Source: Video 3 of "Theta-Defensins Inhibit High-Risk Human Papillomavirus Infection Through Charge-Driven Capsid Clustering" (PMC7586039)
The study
The authors test whether RTD-1, a small, positively charged cyclic peptide (theta-defensin) from rhesus macaques, affects infection by human papillomavirus (HPV), and whether it acts on the virus capsid or on the host cell.

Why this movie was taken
It is one run from a set recorded on a NanoSight NS300, which films particles in liquid by the light they scatter so that software can track them and estimate their number and size. The set covers HPV16 virus-like particles (VLPs, empty capsids about 55 nm across) alone, VLPs with 1, 2 or 5 µg/mL RTD-1, and RTD-1 alone. This file is VLPs incubated with 2 µg/mL RTD-1. There are no cells and no fluorescent marker is described: the greyscale signal is scattered light, and the size of a spot on screen is not the particle's physical size. Single panel, 640 by 480 pixels. About half of the 515 frames are repeats. Frame interval and scale are not stated.

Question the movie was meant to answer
What are the number, brightness, appearance and motion of the light-scattering particles in this sample?

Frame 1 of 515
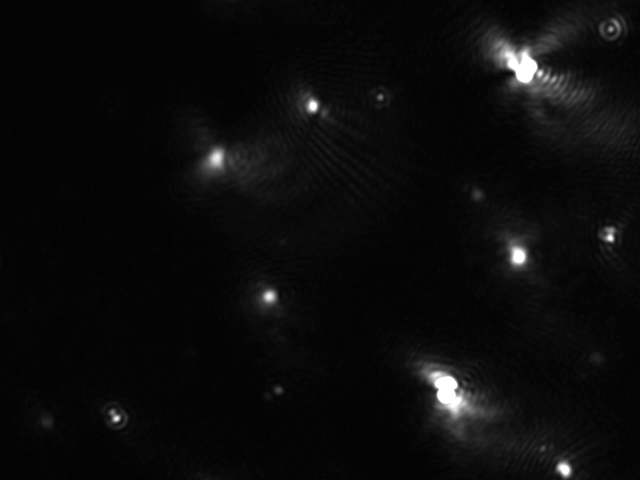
The sample is a cell-free suspension of HPV16 virus-like particles mixed with RTD-1. Each intact VLP is an empty shell about 55 nm across, known from other work to be built of 72 pentamers of the L1 protein [PMC1781933], the protein that also attaches virus to heparan sulfate on host cells. RTD-1 is an 18-residue cyclic peptide, too small to be seen singly here, but its positive charges could let it bind capsids and bridge them into clumps. Dispersed capsids should jitter independently by Brownian motion, whereas clumps should diffuse more slowly and scatter far more light. The experiment therefore asks whether the peptide acts on the virus itself.

At 2 µg/mL, the suspension already holds a sparse, very uneven population: roughly fifteen readily visible scatterers, from barely detectable spots to two intensely bright, multi-lobed bodies. Because small-particle scattering rises roughly with the sixth power of diameter [PMC6751167], this range is hard to explain with single capsids alone and suggests that aggregates are present; ringed spots are probably particles out of focus. In the companion recordings, VLPs alone give nearly three times as many detectable scatterers, mostly compact, while RTD-1 alone leaves the view almost empty. Fewer but far brighter bodies here fit capsids gathered into clumps by RTD-1, better than pre-existing aggregates or peptide particles. Each condition is a single run with unstated camera settings, though, and one frame cannot show motion.

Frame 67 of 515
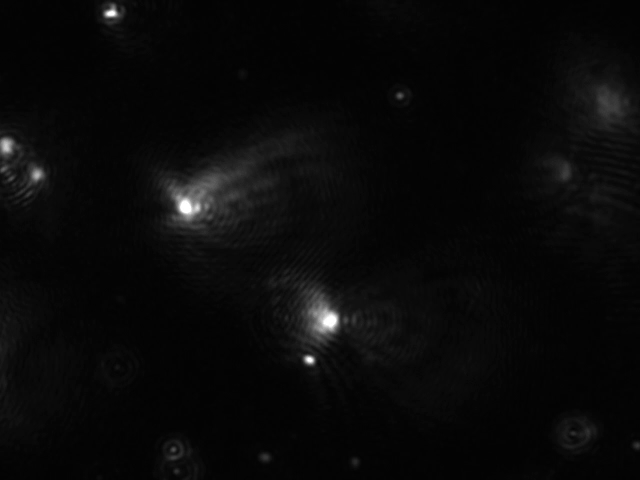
The suspension is flowing through the view, with particles of all brightnesses carried steadily in one direction, so this is mainly bulk transport rather than diffusion. Both intense bodies from the start have been carried out of view, and new scatterers have entered upstream. Numbers or brightness changing here therefore reflect different fluid arriving, not capsids clumping or dissolving.

The incoming fluid again holds two very bright scatterers among dim ones, so the uneven population isn't confined to the first volume. Particles travel at somewhat different speeds, probably because they lie at different depths in the flow. One bright scatterer caught up with a dimmer, ringed one until their images overlapped completely, but the two then drew apart sideways and were distinct again as they left, so they did not bind. Several bodies changed lobing or brightness as they drifted, consistent with irregular aggregates tumbling, though moving through focus or uneven illumination could do the same. Neither RTD-1's role nor particle size can be judged from this drift.

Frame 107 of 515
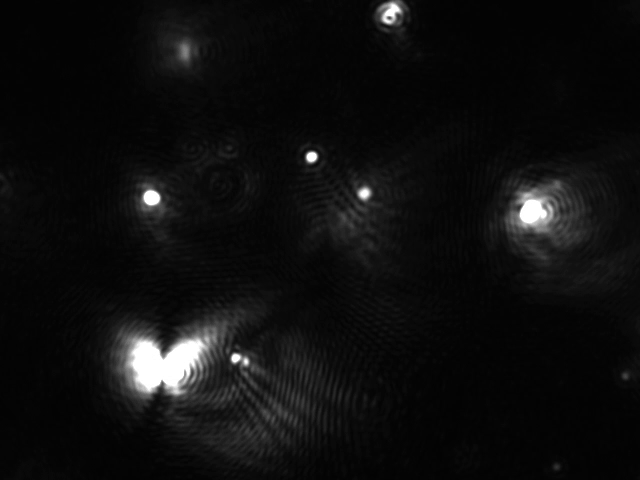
The flow keeps bringing fresh suspension through the view, and the new fluid again carries a few very strong scatterers among dim ones. The bright central body crosses most of the field, while the ringed, out-of-focus particle upstream moves more slowly and falls behind its sharper neighbours. That supports the idea that speed depends on depth in the flow.

The clearest structural evidence is a paired scatterer that enters upstream: its two lobes swing apart, merge and reappear while travelling as one unit, as expected of a tumbling doublet or elongated clump. A compact spot nearby stays round meanwhile, so uneven illumination alone is a weaker explanation. The intense body behind the pair opens into two huge lobes, but its light is saturated and partly diffraction, so this shows neither its true size nor a split. The pair and this body keep a nearly constant spacing, and no particles are seen to join. Any aggregates probably formed before recording, so RTD-1's part in making them has to be judged from the companion recordings, not from this flow.

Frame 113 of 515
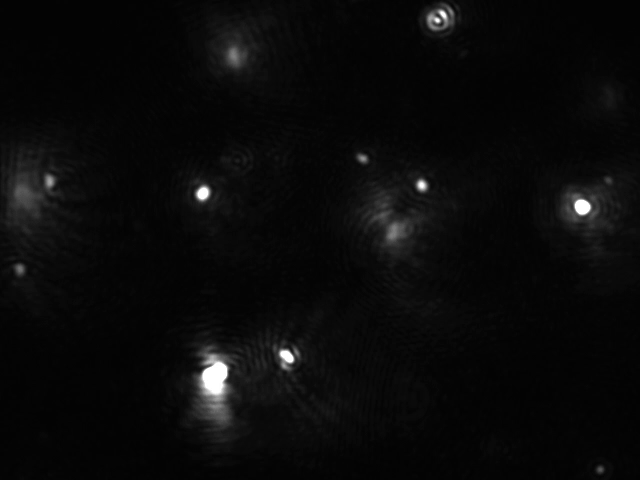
The largest scatterer is probably an irregular clump turning as the flow carries it, so the light it sends to the lens changes with its orientation. Its two huge lobes become a V, then a bent bar, and finally one compact bright body, with no visible fragments shed. That argues against the clump dissolving, although its light remains saturated and tells us little about its true size.

The doublet ahead of it merges into one ringed spot, then looks elongated again, still travelling as a unit. Compact spots also flicker and lengthen, including the round one upstream, so a spot's roundness is a weaker control for illumination than I suggested earlier.

Most particles advance at similar speed, but one small scatterer near mid-field pulls ahead of its neighbour, by diffusion or by lying in faster fluid. More particles enter upstream, and none are seen to join. RTD-1's contribution stays unresolved.

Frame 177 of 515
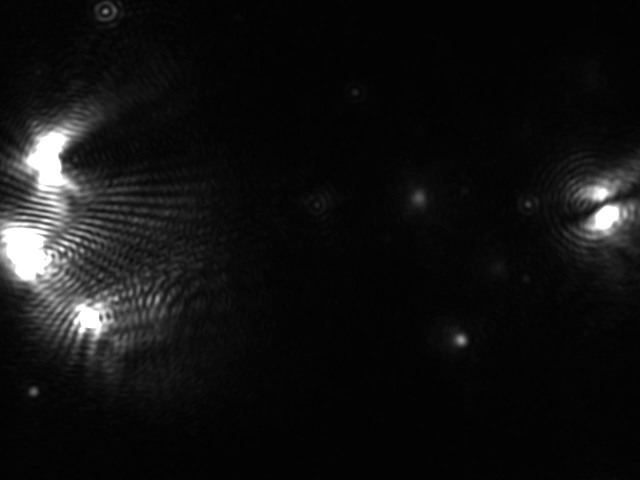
The flow now delivers a group of three intense scatterers entering together upstream, the strongest sign so far that some material is in very large bodies, not dispersed 55 nm capsids. Their scattered light overlaps into fringes, so the frames cannot tell whether they are separate clumps or parts of one loose aggregate. They arrived from outside the view and were not seen assembling.

A body crossing mid-field supports tumbling of irregular clumps: it nearly fades out, returns as haze, then becomes intense and finally two-lobed, while keeping a steady pace. Changing focus may contribute. A ringed particle upstream again lags behind it.

The large clump steadily gained on the doublet until they almost touched while leaving, so their spacing was not constant as I said; different flow speeds explain this without attraction, and they stayed distinct. Such large bodies are much rarer in the VLP-only recording, which fits RTD-1 having bridged capsids beforehand, though no bridging is seen here.

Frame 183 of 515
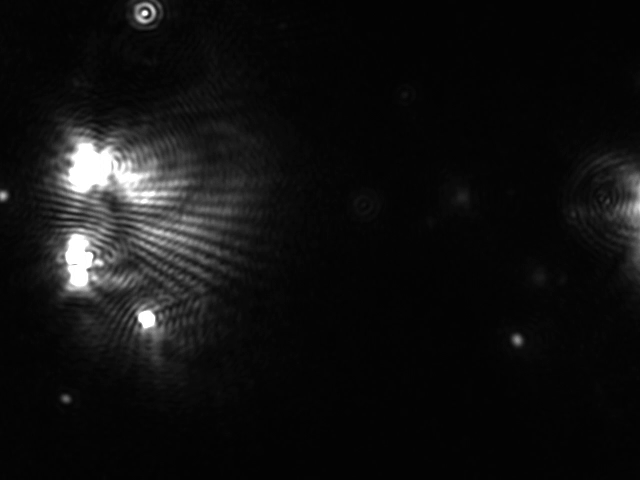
The three intense bodies travel as a group at about the pace of the surrounding flow, so shared transport is enough to keep them together. The one furthest from the ringed particle seems to advance most and the one nearest it least, as if the trio turned by a few degrees. Saturated glare shifts their apparent positions by about as much, however, so whether they form one loose aggregate or are separate clumps cannot be told here.

The upper two bodies change outline sharply from frame to frame, from bars to crosses to stacked lobes, while the third stays compact. Such jumps in so short a stretch suggest interference among many scattering points, sensitive to slight reorientation or flexing, so I earlier leaned too heavily on lobing as evidence of tumbling.

The two-lobed body leaves downstream, merging into one patch of light as it goes, and a small scatterer enters upstream. No joining or shedding is seen, and RTD-1's role remains untested here.

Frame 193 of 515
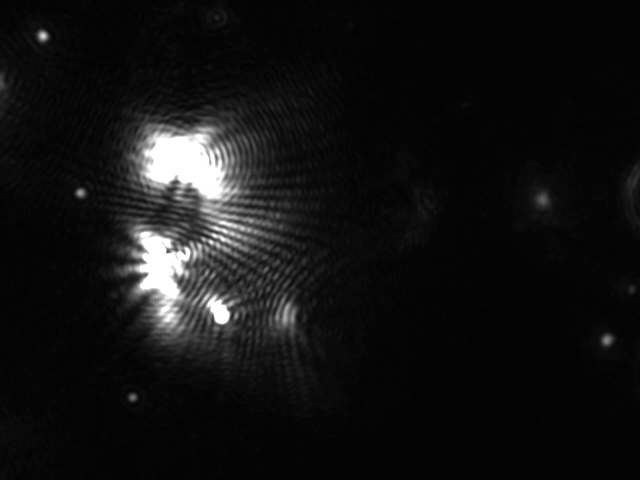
The three intense bodies keep drifting as a group without joining, splitting or visibly shedding material, so any bridging of capsids within them outlasts this stretch of flow. Their outlines swing within a few frames: the body nearest the top ringed particle shrinks to a compact patch as the middle one swells, then spreads again. Recovery that fast points to scattered light shifting with small changes in orientation, not clumps growing or dissolving.

The apparent slow turn of the trio does not continue; when their more compact outlines are compared, it largely vanishes, so it was probably saturated light shifting. Isolated neighbours drift at similar speeds, so shared motion doesn't show linkage either. The fringed patch ahead of the third body comes and goes at a nearly fixed distance, so it is probably light thrown by the trio or a dim companion, not a shed fragment.

Small scatterers flicker too, so brightness is a poor guide to size. One more enters upstream.

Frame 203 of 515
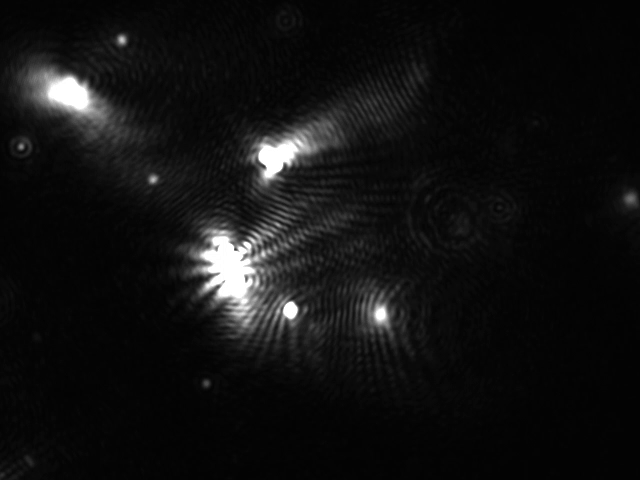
The bright bodies are proving to be separate bodies carried by the same flow, not one linked assembly. The one nearest the top ringed particle gradually pulls ahead of the middle one, by more than its own outline's flicker would easily explain, as expected if the two lie at different depths. The fringed patch ahead of the third body becomes a compact spot and widens its lead, so it is probably a particle in its own right, not light thrown by the trio as I suggested.

When the middle body dims, it shows a ringed part beside a small round one; they merge into a rayed glare again without parting. This fits a clump with at least two scattering centres, though two particles in line or interference could look alike.

Another body drifts in upstream as haze and abruptly turns intense, probably through orientation or focus, not growth. Large scatterers thus keep arriving ready-made, but whether RTD-1 bridged capsids to make them remains open.

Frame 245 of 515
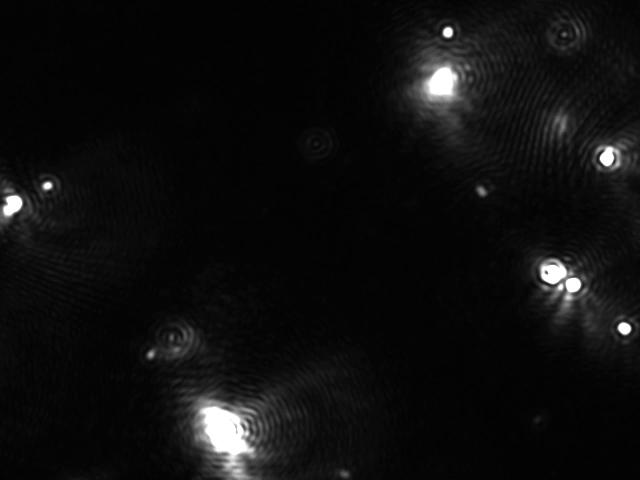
The middle body of the former trio now looks like a real two-part structure, probably a clump of two joined masses or two particles travelling very close together. As its glare shrinks, two bright parts stay resolved, and the line between them turns steadily one way, through roughly 50 degrees, while their spacing changes little after an early drop. A rotating doublet would do this; two particles at slightly different depths could mimic it. This steady turn is better evidence of tumbling than the flickering lobes.

The flow sorts particles by speed: the large upstream body nearly draws level with the small spot ahead of it, while the slower ringed particle fades into faint rings, presumably moving out of focus.

The nearest trio body repeatedly collapses to a compact pair of lobes and brightens again, so its glare overstated its size. Two more intense bodies enter ready-made, one flaring, dimming and flaring again. No joining is established, and RTD-1's role remains open.

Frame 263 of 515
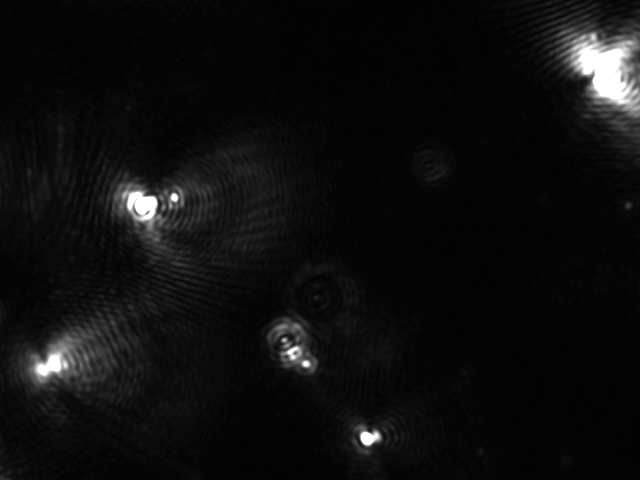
The suspension keeps flowing, and particles at different depths probably overtake one another without sticking. Two small scatterers drift through the rings of the lower ringed particle: the leader emerges clear ahead of it, and the follower moves from behind the ring centre to just ahead of it. The two keep their order throughout, as expected if both lie in slightly faster fluid, and overlapping images need not mean contact.

The two-part body turns by roughly another 25 degrees with little change in spacing before leaving downstream, still consistent with a rotating doublet. The lower intense body collapses to a compact spot, then resolves briefly into two nearly equal lobes. The largest body shrinks, swells, opens into two lobes and flares again, with no visible shedding, so brightness swings still reflect changing scattering rather than growth or breakup.

The faint ringed particle near mid-field repeatedly dims and recovers with similar-sized rings, so I was too quick to attribute such fading to lost focus. Another intense body arrives ready-made upstream; RTD-1's part in forming these bodies remains unknown.

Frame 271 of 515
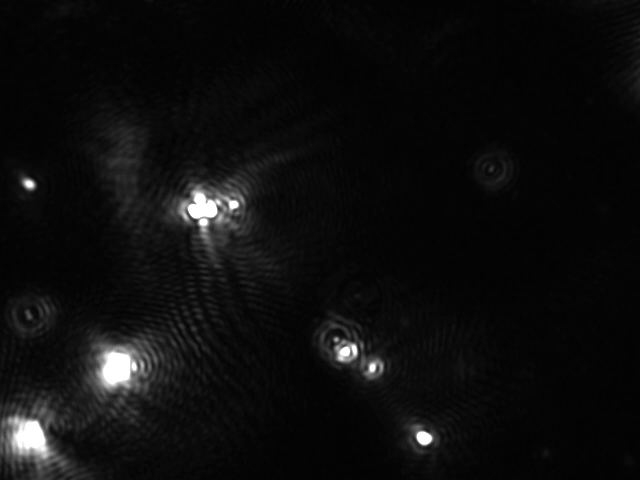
The leader of the two small scatterers that crossed the lower ringed particle is now leaving it behind. The gap widens unevenly but clearly, nearly doubling, which favours passing in faster fluid over binding. The follower sits just ahead of the ring centre and gains little on it, so those two may be joined, or simply move at nearly the same speed.

The lower two-lobed body contracts to a compact spot, then abruptly swells into saturated glare without visibly gaining material. A newly arrived ringed particle brightens, nearly vanishes and recovers just as quickly. Such reversals suggest changing orientation and interference, not capsids assembling or dispersing.

The largest body leaves downstream, and its shrinking glare uncovers a small spot beside it. That spot was already drifting on its own before the body drew level with it, so it is an overtaken neighbour, not part of the clump or a fragment. More scatterers arrive ready-made upstream, so RTD-1's role in forming them stays unresolved.

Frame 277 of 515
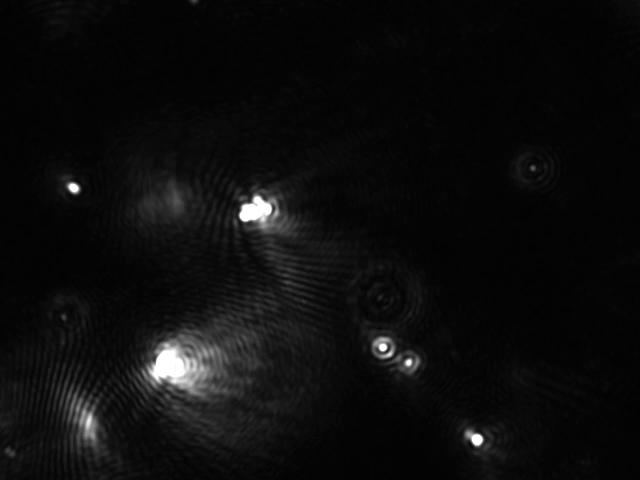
The two small scatterers that drifted through the rings of the lower particle now travel as a pair. They hold nearly the same spacing and orientation, and both lag the brighter body ahead. A loosely linked pair or two particles at one depth would do this. The rings around the trailing spot fade, return and are gone again while it persists, which suggests a third scatterer overlapping it.

The intense bodies drift about a third to a half farther than the pair, consistent with flow that varies with depth. Their light again swings within a few frames: the lower body contracts, then flares, while the one behind it fades to a streak. The compact spot that entered just ahead of the multi-lobed body merges into its shifting lobes; because it arrived as a scatterer in its own right, it is probably hidden by the glare, though attachment can't be excluded. No assembly or shedding is seen, leaving RTD-1's role untested here.

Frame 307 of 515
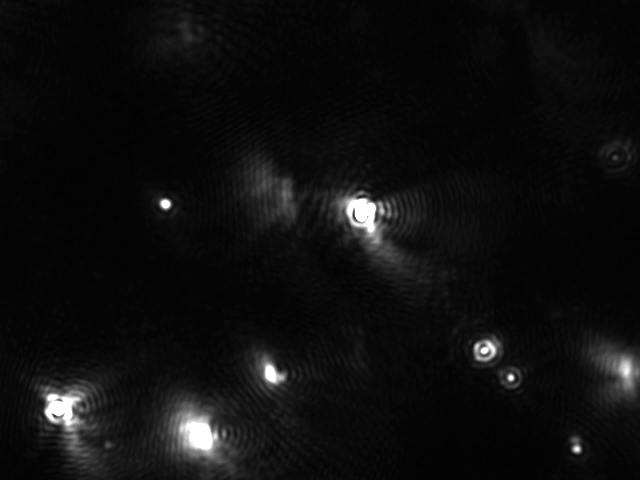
The carrier flow falters, then recovers: every particle I can follow slips back upstream together soon after frame 277, by about three frames' worth of normal travel, creeps forward again, then picks up steady speed. Diffusion cannot move separate bodies in unison, so this is probably a pressure pulse or disturbance in the chamber. An editing jump is less likely, because particles returning to their old positions look different.

Through the reversal, no body visibly joins or sheds material. The small pair stays together, but its spacing shrinks and widens irregularly, arguing against a rigid doublet. Its net advance nearly matches that of the intense bodies, so the speed gap I attributed to depth doesn't hold over this longer stretch.

Scattering still swings without lasting direction: the lower body contracts and relobes, the one behind flares, and a hazy scatterer near the downstream edge brightens into a streak, probably through orientation or focus. Another intense body enters upstream ready-made. Any bridging by RTD-1 would have occurred earlier, out of sight.

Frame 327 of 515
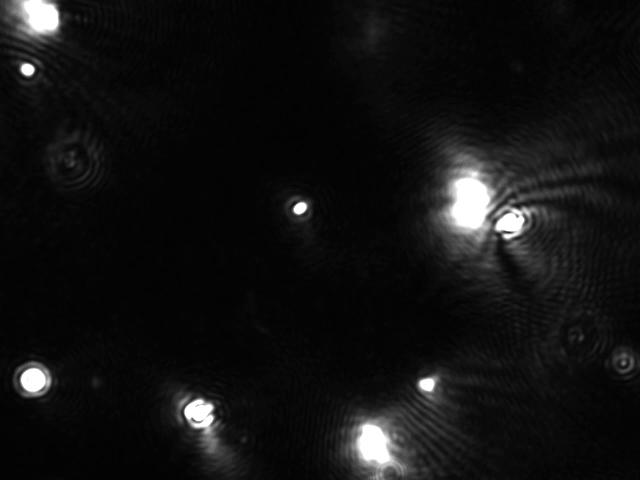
The flow is steady again and keeps sorting ready-made bodies by speed. The third scatterer I suspected behind the small pair is now confirmed: a faint ringed particle falls progressively behind the pair's trailing spot, so its earlier overlap was not attachment. The pair itself stays close as its leader leaves, though its spacing still fluctuates. Advances differ modestly across the field, as expected for particles at different depths, although glare blurs the position of the brightest ones.

The hazy scatterer behind the central ringed body sharpens into streaks and then flares into an intense two-lobed mass, closing on its neighbour as it does so. The fringes around the two show their scattered light interfering, not contact, and the rise is probably reorientation or focus, since nothing is seen to add to it. The ringed body briefly saturates into a disc and recovers.

Upstream, another intense body, two compact ones and a ringed particle arrive already formed, so RTD-1's role in forming them remains open.

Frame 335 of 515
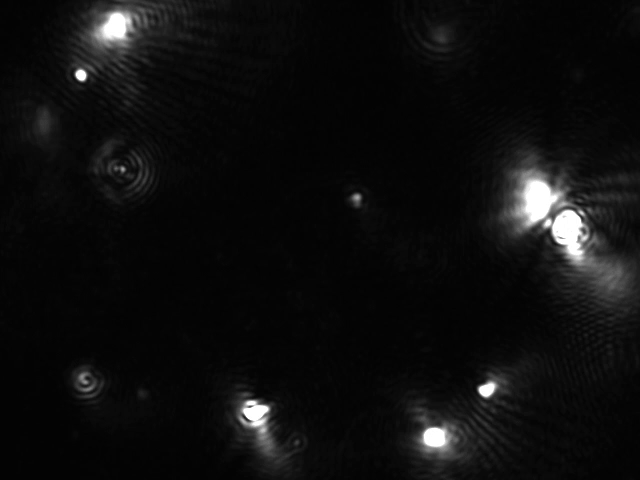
The flow carries the whole suspension forward at a steady pace, while compact scatterers also wander a little across it. The lone mid-field spot drifts gradually to one side, and the ringed body and the compact spot downstream shift the other way. Opposite sideways drifts suggest Brownian motion on top of transport, though uneven flow could contribute, and without a time or distance scale they give no size.

The intense mass beside the ringed body loses its flare almost at once, survives as shifting haze and lobes, then brightens again. Its brightest patch jumps toward and away from its neighbour, so the approach I described was probably shifting glare. The large upstream body also collapses and recovers, out of step with the small spot beside it, which argues against a shared illumination flicker and for changing orientation and interference. The lower upstream particle fades from a saturated disc to rings, through focus or rotation.

No joining or shedding is seen, so RTD-1's role remains unresolved.

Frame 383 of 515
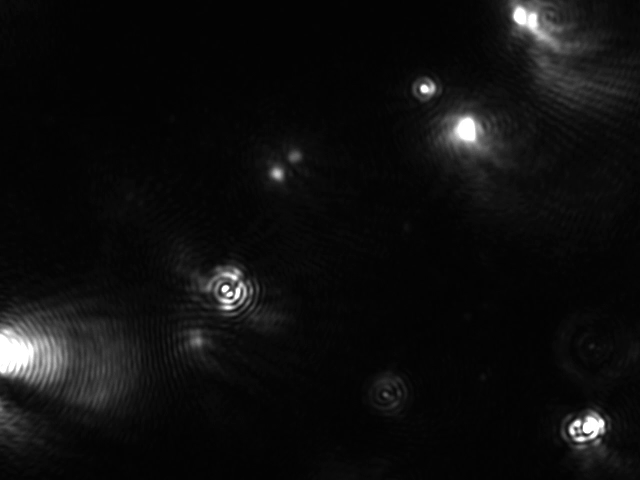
The flow keeps separating particles that merely look associated. A hazy scatterer entering behind the upper upstream ringed particle drifts into its rings, crosses them and moves clear, also passing the small spot above. It flares as it crosses, almost fades, and emerges intense, so brightening at an encounter is not fusion. Over most of the interval it travels roughly one and a half times as far as the ringed particle, so my "modest" speed differences were understated; depth in the flow is the likely cause.

Two dim, compact scatterers enter together, but their spacing and relative angle change irregularly as they drift. Independent Brownian motion within the stream fits better than a rigid doublet, though a flexible link isn't excluded.

The topmost body alternates between one mass and two lobes, and the lower body's saturated disc resolves into several lobes as it nears the exit, suggesting compound clumps or interference. Another very intense body arrives already formed. No stable joining or shedding is seen, so RTD-1's role remains unproven.

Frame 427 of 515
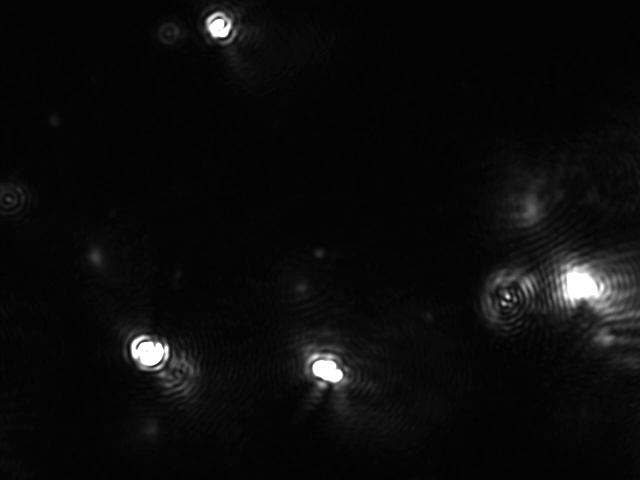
The flow again separates particles that briefly look like one clump. A bright lobe appears behind the central ringed body, merges into its saturated glare, then emerges ahead as a compact, intense scatterer. A hazy spot beside them likewise passes the ringed body and brightens, travelling about one and a half times as far. Passing in faster fluid explains this better than shedding, although the glare hides the moment of overlap. I therefore overvalued momentary lobes as evidence of compound clumps, and tracking software might count such overlaps as one particle.

The dim compact pair spreads irregularly before leaving, which strengthens the case for independent particles. The huge upstream body enters as broad glare but tightens to two joined lobes, with no visible fragments left behind. Two new close pairs arrive ready-made. In the lower, the leader fades to faint rings while its follower saturates, so their illumination isn't simply flickering together. RTD-1's role remains unproven.

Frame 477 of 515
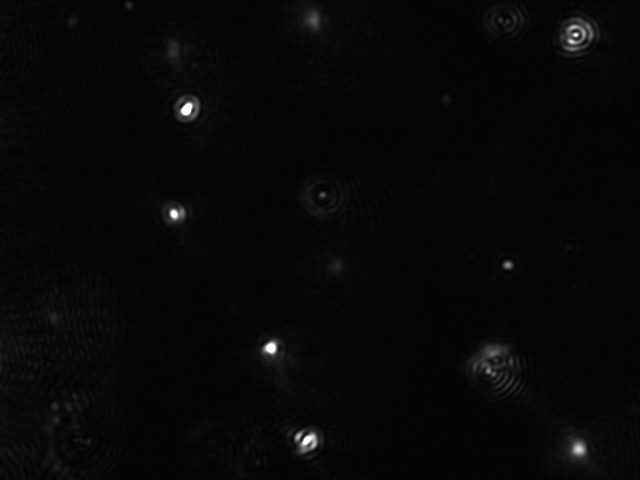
The flow brings the lower pair into overlap: the saturated body draws level with its ringed leader and fades to a hazy patch beside the rings, with no sign that the two fuse. Higher up, a small scatterer that brightened and then dimmed starts behind that body and ends slightly ahead. A newer pair near the lower edge comes apart, its compact member outrunning a ringed particle that almost vanishes. Travel differs by about a third between fast and slow particles, probably mostly with depth.

The multi-lobed clump reshapes its scattering but leaves downstream without visible fragments. The upper bright body fades to clean rings, through focus or orientation.

With the most intense bodies gone or dimmed, the view now holds mainly compact and faint scatterers. This is a different parcel of suspension, not aggregates dissolving, and shows how strongly counts depend on the volume sampled. RTD-1's role is therefore better judged from whole recordings of each condition than from any one moment here.

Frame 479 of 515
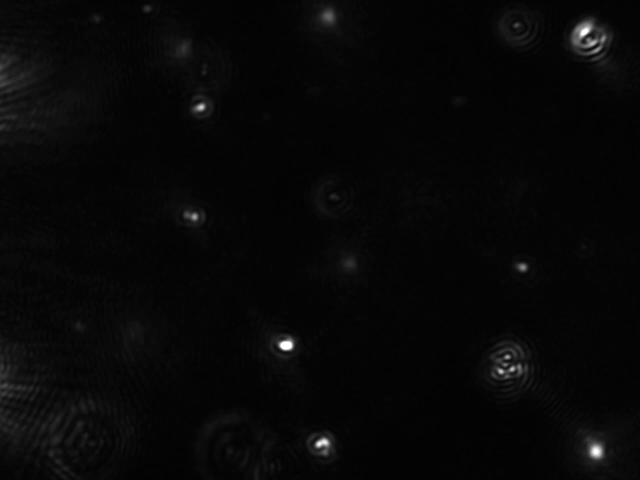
The suspension keeps drifting downstream by only a small step, while the light from individual particles changes far faster than material could assemble or disperse. The ringed particle at mid-field and the hazy spot near the upper edge almost vanish and then recover, just as the compact body below mid-field swells into saturation and shrinks again. Opposite changes at the same moment rule out a shared illumination flicker as the whole cause. Rapid reorientation or interference among scattering points fits better.

The hazy patch beside the lower ringed particle spreads into a rim, then can no longer be told apart from several bright points inside the rings. For this moment, overlap and attachment look alike.

Fans of fringed light appear at two places along the upstream edge, probably thrown by very strong scatterers just out of view, so intense bodies may soon return. None of this tests RTD-1's role.

